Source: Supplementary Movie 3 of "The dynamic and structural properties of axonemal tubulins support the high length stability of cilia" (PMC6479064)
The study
The authors purify tubulin from the axonemes (the microtubule cores of cilia) of the green alga Chlamydomonas reinhardtii, reassemble it into microtubules in a flow channel, and measure how the ends behave, with bovine brain tubulin as comparison. There are no cells in the movie.

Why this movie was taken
It is one example of a single axonemal microtubule in the dynamic assay. Short stabilised seeds (GMPCPP, TAMRA-labelled bovine brain tubulin) are fixed to the coverslip by antibodies, and axonemal tubulin with GTP is added at 28 °C. Imaging is label-free interference reflection microscopy: microtubules look dark on grey, and contrast depends on how much material is there, so seed and extension are not marked by different colours. Single panel; 181 frames, about 5 s apart, printed clock 00:00 to 15:00 (min:s). The length of the scale bar, the tubulin concentration and which end is plus are not stated for this movie.

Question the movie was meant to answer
How does the position of each microtubule end change over time, is the rate of change steady or variable, and does the appearance of the ends change?

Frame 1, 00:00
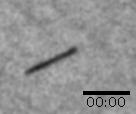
The system is a single microtubule, a hollow tube of αβ-tubulin dimers stacked head to tail into protofilaments. GTP-tubulin adds at the ends and its GTP is hydrolysed after it is built in, so a growing end is thought to be protected by a cap of recently added subunits. When that cap is lost, protofilaments peel outward and the end shrinks rapidly (catastrophe), sometimes recovering (rescue). The plus end generally grows faster than the minus end. Here the GMPCPP seed resists disassembly and serves as a template, so any lengthening should come from Chlamydomonas axonemal tubulin. In the cilium this tubulin builds long-lived doublets supported by many partner proteins; the assay asks how it behaves without them, and whether its ends grow steadily and keep their form.

At the start the polymer is one straight, stiff filament, about 1.2 scale bars long, lying close to the glass along its whole length. Both ends look compact, with no resolvable curl or fainter extension. The modest contrast variations along it could reflect height above the glass or noise as well as mass. It may be bare seed or already carry some axonemal lattice; one frame reveals neither growth nor polarity.

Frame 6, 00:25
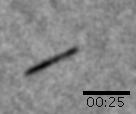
Neither end of the microtubule grows or shrinks measurably in these 25 s. One end may sit very slightly farther out, but by no more than a few hundredths of a scale bar, about as much as the tip's outline varies between frames, so I would not call it growth yet. No rapid retreat of the kind expected after a catastrophe is visible. Tubulin may still be arriving and leaving at both tips with little net gain, or the seed may be in the lag often seen before templated growth takes off in other tubulin assays; the frames cannot separate these.

The filament stays straight and fixed in place, as expected for an antibody-held seed, and both ends remain compact. The half away from that possibly advancing end looks somewhat darker, but without a change in length this could simply reflect focus or height above the glass, and is not evidence of added tubulin.

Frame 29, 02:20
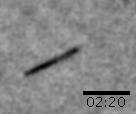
Both microtubule ends remain close to a standstill through these nearly two minutes. Each tip may lie a few hundredths of a scale bar farther out at 02:20, but the moments in between show no steady advance leading up to this, so I would still not call it growth. Neither tip makes a visible excursion outward followed by a rapid retreat.

The stall is therefore longer than the first 25 s suggested. Probably axonemal dimers bind the tips but leave before enough neighbours lock them in. In other tubulin assays, blunt seed ends elongate only after overcoming such a barrier. Very short extensions that grow and collapse below the optical resolution would look the same.

The darker half of the filament keeps its contrast throughout, so passing noise is an unlikely explanation. A lasting difference in height above the glass or in polymer mass remains possible. Both ends stay compact, with no sign of tapering or curling.

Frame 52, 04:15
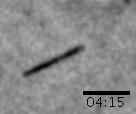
The microtubule has begun to lengthen clearly at one end, the tip of its paler half, which now lies about a tenth of a scale bar farther out and stays there. Since the seed itself should not elongate, this is most likely new axonemal lattice. The growth is uneven: the tip is still nearly stalled at 02:40, gains most of its length by 03:00, creeps outward until about 03:35, then makes no clear gain through 04:15. Net growth depends on a small excess of dimers arriving over dimers leaving, so a modest shift at the tip could speed or pause it.

From 03:00 the outermost stretch is fainter than the shaft behind it. This would fit protofilaments of unequal length, but blur or a tip lifting off the glass could look similar.

The other end stays compact and seems to creep out by about 0.03 scale bar over the interval, small beside the burst but a consistent trend rather than flicker alone. The more active end is perhaps the plus end, though one short burst cannot establish polarity. No catastrophe is visible.

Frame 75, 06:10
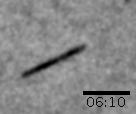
The microtubule is now lengthening very slowly at both ends, with dimer addition only slightly outpacing loss, but the two tips behave differently. The end that grew first keeps its earlier gain, moves out another 0.04 scale bar by about 04:40–05:00, then stands still through 06:10 apart from wavering between frames. The opposite end creeps out throughout, by about 0.05 scale bar in nearly two minutes, roughly twice the average rate of the first end here.

So axonemal tubulin is probably extending both ends, one in bursts separated by pauses and the other by small, continual additions. Rates over this interval would not tell plus from minus.

The faint, blunt tip seen at 04:15 darkens and narrows by 04:35–04:55. Lagging protofilaments may have caught up, or the tip may have settled closer to the glass. Its last stretch remains paler than the shaft. The retained length argues against catastrophe.

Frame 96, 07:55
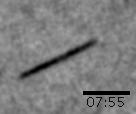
The microtubule has entered its fastest elongation so far, almost all at the end that grew first, where dimer addition now clearly exceeds loss. That end gains about a quarter of a scale bar and the filament goes from roughly 1.5 to 1.8 scale bars. Growth is again intermittent: the tip is stalled until 06:45, edges out by 07:00, gains about a tenth by 07:20, pauses until 07:35, then gains more than a tenth by 07:50. Such variation could reflect a tip structure that alternately favours and hinders incorporation.

The opposite end adds only about 0.05, at much the same slow pace as before, so this asymmetry strengthens the case that the active end is plus.

At 07:20 the new stretch is thinner and paler than the shaft, then darkens by 07:55, perhaps as lagging protofilaments fill in or the lattice settles nearer the glass. From about 07:10 to 07:40 a pale patch stays just beyond the tip and moves out with it, so a passing particle is unlikely. In interference reflection, material raised off the glass can turn from dark to pale, so the outermost protofilaments probably curve or tilt upward, and the dark tip need not mark the true end. Neither end retreats.

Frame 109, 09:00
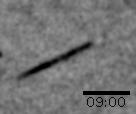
The microtubule's leading end has switched from growth to a slow net retreat, its first. The dark tip holds its length until about 08:00, then draws back gradually, by just under a tenth of a scale bar at 09:00. A catastrophe would usually run much faster and continue toward the seed. A pale patch lies just beyond the tip through most of this minute and retreats a little with it, so the end may be curving further off the glass, shedding a few overhanging protofilaments, or both.

The opposite end has crept out by about 0.05 at 08:20, so total length falls only slightly, to roughly 1.75 scale bars. Markings along the shaft stay in place, which argues against sliding.

Between 08:50 and 08:55 this slower end changes abruptly: about the last quarter scale bar loses up to a quarter of its contrast, including lattice that was dark before, while its faint outer limit stays where it was, leaving a pale, tapered tip. This could be the sudden loss of some protofilaments while others remain, a partial catastrophe without shortening. A stretch lifting slightly would look similar.

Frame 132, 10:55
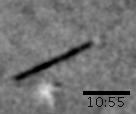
The microtubule's first-growing end is now paused, while the opposite end keeps up its slow growth and so provides nearly all the new length. The paused dark tip draws back very slightly more until about 09:10, then stays within its flicker, so no catastrophe followed. The pale patch remains just beyond it throughout, probably a short tip held off the glass. The pause could mean that arrival and loss of dimers balance, or that growth goes on in the raised part.

The opposite end gains about 0.08–0.10 scale bar, bringing the filament to roughly 1.8. It runs at about 0.04 scale bar per minute, close to its earlier pace, so the ends have not exchanged roles: one is slow and nearly steady, the other works in bursts and pauses. That contrast points to tip structure rather than a change in tubulin supply.

The opposite tip also regains its form. Its pale stretch darkens from the shaft side outward and is dark and blunt by 10:35–10:55. This order fits protofilaments regrowing alongside those that had stayed, though a stretch settling back onto the glass fits as well. A faint, slightly off-axis wisp beyond the tip at 10:00 is not sustained at 10:15.

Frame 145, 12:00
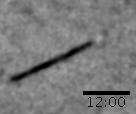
The microtubule keeps growing at the slower, steadier end, while the first-growing end shows no net change. The growing tip advances about 0.09 scale bar, bringing the visible filament to roughly 1.9, somewhat faster than its usual pace. A faint stub projects ahead of the dark shaft by 11:05–11:15 and darkens into the shaft by 11:30; the tip then holds until just before 12:00. This order fits a few leading protofilaments extending first and the rest of the tube filling in behind, though a new tip settling onto the glass would look alike. A paler neck just behind the tip comes and goes, so it is not a stable defect.

At the static end the pale patch still lies just beyond the dark tip, close to the filament's axis, as it has for minutes. Something that stays with the tip so long is unlikely to be a passing particle. In interference reflection a tip raised off the glass can look pale, so this end probably extends up to about 0.2 scale bar farther than its dark part shows, as a tilted tube or a curved set of protofilaments. Its long pause may therefore be only a pause of the part touching the glass.

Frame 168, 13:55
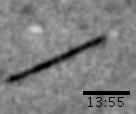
The microtubule's first-growing end adds about 0.3 scale bar of visible lattice between 12:00 and 12:15, faster than any earlier step, and the filament ends near 2.3 scale bars. The new stretch appears already dark, bent slightly off axis and joined by a thin neck, then straightens by about 13:00, as if a raised extension came down onto the glass. Settling of the earlier pale patch alone does not explain it: the dark tip passes the old patch's outer limit, and a new, larger patch forms up to a quarter scale bar beyond. Either a longer extension had risen steeply out of view, or assembly was truly fast, perhaps as missing protofilaments added alongside ones already in place and closed a curved sheet into a straight tube. Curved sheet-like tips have been seen on other microtubules growing in vitro (PMC7387542).

The dark tip then draws back about 0.1 by 13:20 and regains it by 13:55. The outer limit of the pale patch does not move during this, so lattice was probably lifting and settling rather than being lost and regained.

The opposite end creeps out about 0.07 and becomes tapered, perhaps from unequal protofilaments. No catastrophe is visible.

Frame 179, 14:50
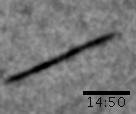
The microtubule's first-growing end gains about 0.2 scale bar, and this time much of the gain is probably settling of lattice already assembled. The visible tip holds still from 13:55 to 14:35, then advances about a tenth by 14:40 and as much again by 14:50, bringing the filament to about 2.5 scale bars. The pale patch sits beyond the tip throughout the pause, fades at 14:40 and is replaced by dark shaft by 14:50. The dark shaft ends close to the patch's former outer limit, which had not moved during the pause, and no new patch forms beyond it. This fits a raised tip coming down to the glass, possibly as missing protofilaments are added and a curved sheet closes and straightens. These 15 s therefore do not give a reliable assembly rate.

At 14:50 a faint, slightly hooked stub remains beyond the dark shaft, either a few leading, curved protofilaments or a tip still lifted.

The opposite end stays tapered and moves no more than its flicker. The first-growing end has now supplied most of the added length, which favours plus without proving it. No catastrophe is visible.

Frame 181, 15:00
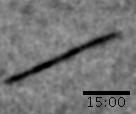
The microtubule ends the movie still extended, with little change in these last 10 s. At the first-growing end, dark shaft fills in part of the faint stub, by about 0.05 scale bar. A paler, blurred tip still extends beyond it and its outer limit hardly moves, so this is probably more settling or filling in of protofilaments than new growth. The opposite end only flickers in position.

Over 15 minutes the filament has roughly doubled, from about 1.2 to 2.5 scale bars. The first-growing end supplied about two-thirds of the gain, so it is probably plus. Axonemal tubulin alone therefore seems able to extend both ends, but in different styles: the first end in bursts, long pauses and one slow partial retreat, the opposite end at a low and nearly steady pace once it had started. Both tips alternate between compact, tapered and faint, and the first end long carried a pale, probably raised tip. Changing tip structure could cause the bursts and pauses, though lifting distorts some of them. No full catastrophe occurred, but one filament cannot give its frequency.

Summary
A stabilised microtubule seed provides a lattice onto which GTP-bound axonemal tubulin can assemble. Each end lengthens when dimer arrival exceeds loss, and GTP hydrolysis behind the tip makes the older lattice liable to disassemble if the protective cap is lost. This microtubule barely changed for about two minutes. After that its ends behaved differently. The first-growing end advanced in bursts separated by pauses: about a tenth of a scale bar between 02:55 and 03:35, a quarter between 07:00 and 07:50, 0.3 at 12:00–12:15 and at least 0.2 at 14:35–14:50. Its dark tip drew back about a tenth between 08:00 and 09:10. The opposite end crept out at a nearly steady 0.04 scale bar per minute. The visible filament went from about 1.2 to 2.5 scale bars, with roughly two-thirds of the gain at the first-growing end, which is probably plus. No full catastrophe was seen.

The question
Both ends moved outward. The rate was strongly variable at the first-growing end, with a stall at 02:20, steps at 03:00 and 07:20–07:55 and a pause from 09:10 to 12:00. At the opposite end it was close to steady from about 02:20 on. If the bar is 3 µm, as labelled in the study's brain-tubulin movie where it has the same length in the image, the steady end grew near 0.12 µm per minute, within the 0.08–0.40 reported for regenerating flagella (PMC12170345). The ends also changed appearance. A pale patch stayed just beyond the first end for most of the time from 07:10 to 14:35, probably a tip curved or tilted off the glass. The opposite end paled suddenly at 08:55, was compact again by 10:55 and tapered at 15:00. True rates at the first end, and which end is plus, remain unresolved.

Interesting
First, one end grew in bursts and the other almost steadily in the same solution, so local tip structure, rather than tubulin supply, may set the pace. Confidence is moderate, since lifting hides some growth. Polarity-marked seeds and many filaments would check this.

Second, the opposite end lost up to a quarter of its contrast at 08:55 without shortening, then refilled from the shaft side outward over about 90 s. Some protofilaments may have been lost and regrown alongside survivors, or the stretch may have lifted. Confidence is low to moderate. Labelled tubulin in epifluorescence, which depends less on height, would separate these, and cryo-electron microscopy could show tip shapes.

Third, the two late jumps differ. At 14:50 the dark shaft reached the old limit of the pale patch, which fits settling of assembled lattice. At 12:15 it passed that limit and a larger patch formed beyond, so fast assembly or a steeply raised extension is needed. No such patch is obvious at the tips in the brain-tubulin movie, while another axonemal microtubule in the study shows pale and hooked tips at both ends. Closing of a curved sheet into a tube could link growth and straightening; confidence is moderate. Imaging at several heights, or holding tips near the glass with a crowding agent while controlling for its effect on growth, would test this.

